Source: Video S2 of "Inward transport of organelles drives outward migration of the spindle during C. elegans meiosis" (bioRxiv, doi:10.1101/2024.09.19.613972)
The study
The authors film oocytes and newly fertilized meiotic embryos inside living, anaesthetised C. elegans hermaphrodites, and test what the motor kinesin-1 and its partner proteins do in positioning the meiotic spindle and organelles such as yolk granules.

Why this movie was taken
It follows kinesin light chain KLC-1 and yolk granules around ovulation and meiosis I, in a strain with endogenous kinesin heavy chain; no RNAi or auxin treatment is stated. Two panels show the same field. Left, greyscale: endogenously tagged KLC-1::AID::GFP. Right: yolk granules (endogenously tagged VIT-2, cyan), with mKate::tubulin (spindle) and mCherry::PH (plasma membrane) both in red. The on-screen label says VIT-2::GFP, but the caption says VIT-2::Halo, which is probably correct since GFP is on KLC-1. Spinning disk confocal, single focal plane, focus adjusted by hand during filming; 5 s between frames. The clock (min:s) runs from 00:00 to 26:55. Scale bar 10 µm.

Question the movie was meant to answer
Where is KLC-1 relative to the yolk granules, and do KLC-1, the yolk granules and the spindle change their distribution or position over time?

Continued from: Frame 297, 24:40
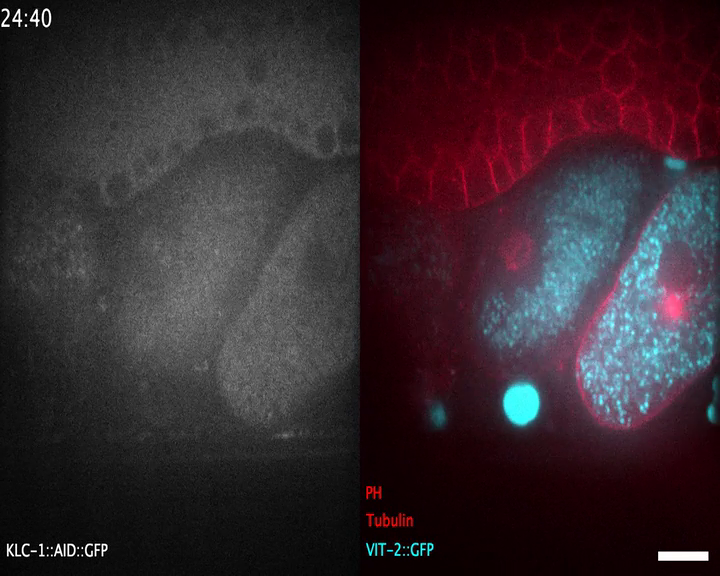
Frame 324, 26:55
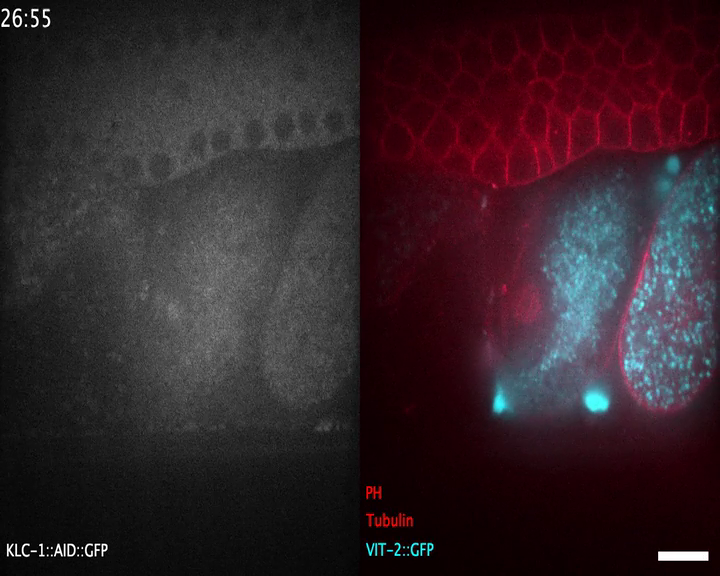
The meiotic cell keeps its spindle and packed yolk while KLC-1 settles on the spindle. From the first seconds of this interval to its end, two to four short KLC-1 bars lie in a row across the middle of the spindle, each stretched along the microtubules, and they follow it as it moves. Their contrast is roughly one and a half to two times that of equal areas nearby, and they have little VIT-2 counterpart. In other work KLC-1 and KCA-1 pass from yolk granules to spindle microtubules during ovulation and occupy the metaphase I midzone [PMC12475937], which is the likeliest reading here. The granule-like spots just distal, some also visible in the membrane/tubulin channel, stay separate from the spindle and may be autofluorescent. Most remaining KLC-1 is a haze over yolk-rich cytoplasm.

The cell is squeezed into a taller shape, probably by the spermatheca. The change is mostly over by 25:50: its lower end presses in, an extracellular yolk droplet becomes a crescent and gives way, and droplets flank that end. The spindle travels about 10 µm the same way, mainly with its cell, and stays a compact ring, without visible anaphase, about 5 µm from a faint distal membrane that could be oocyte cortex or spermathecal wall. Yolk narrows into a column with a clear rim, so it stays packed although KLC-1 no longer marks it strongly, while the uterine embryo's yolk stays dispersed. The embryo's centrosome and nucleus fade, probably by leaving focus.

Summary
A C. elegans oocyte waits in prophase, matures, is squeezed into the spermatheca and begins meiosis on an acentrosomal spindle; other work shows that kinesin-1 packs yolk inward and moves this spindle to the cortex. Until about 15:45 the yolk-rich -1 oocyte stays blocky, its intact nucleus excludes yolk and KLC-1, and KLC-1 clusters coincide with yolk granules. It then rounds, and by 16:55 microtubule bundles appear in the nuclear region, so the envelope is probably breaking down. The cell bulges, elongates and bends from 19:30 to 20:05 and is oval by 20:20, probably inside the spermatheca. From 20:25 to 22:50 the spindle approaches its own cell's distal membrane, from about 15 to 8 µm, while yolk withdraws from the cortex into a proximal mass and KLC-1 loosens from it. Loose bundles are a compact spindle by 22:55. The cell is squeezed and shifted at 23:45–24:20 and again by 25:50, carrying spindle and yolk. From about 24:25 KLC-1 foci sit on the spindle. By 26:55 yolk is still packed, the spindle shows no anaphase, and the cell has not visibly entered the uterus.

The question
Largely answered. Before ovulation KLC-1 matches VIT-2 granules at granule scale (correlation about 0.5 to 0.6, near zero when one image is displaced by 2 µm), though incompletely. The match weakens during ovulation and is about half as strong by 22:50, leaving KLC-1 mostly a haze, while yolk stays packed to the end. KLC-1 then appears as a row of short bars across the spindle (24:25–26:55), probably its midzone, as reported elsewhere [PMC12475937]. Yolk changes from filling the cytoplasm (00:00) to a proximal mass with a clear rim (22:55). The spindle moves outward within its cell, then stays about 5 µm from the distal membrane; later movements are mostly carriage. Refocusing and falling signal limit the size and timing of KLC-1 release, and without kinesin-1 depletion the movie cannot show cause.

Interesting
1. KLC-1 leaves yolk granules but yolk stays packed (22:50 to 26:55). Transport may be needed to pack yolk but not to hold it there. The loss is fairly secure, because VIT-2 granules remain resolved; the idea is a guess. Deplete KLC-1 or kinesin heavy chain acutely just after ovulation and ask whether yolk relaxes outward.

2. KLC-1 appears on the spindle only after its match with yolk has fallen. The same molecules may be handed over, perhaps by a cell-cycle switch on the cargo link. Moderate confidence: the foci persist and follow the spindle, but earlier ones could have been missed out of focus. Photoconvert KLC-1 on yolk and look for it on the spindle, with histone and midzone markers, and in embryos delayed in metaphase I.

3. Yolk is already denser proximally before ovulation (06:40, 16:55), and the spindle later sits in the yolk-poor distal cytoplasm. Prophase asymmetry may bias where the spindle goes, away from the leading end, where sperm usually enter. The asymmetry is fairly secure in these planes, but the link is a guess. Track nucleus, yolk and spindle in 3D across many ovulations, including oocytes with little yolk.

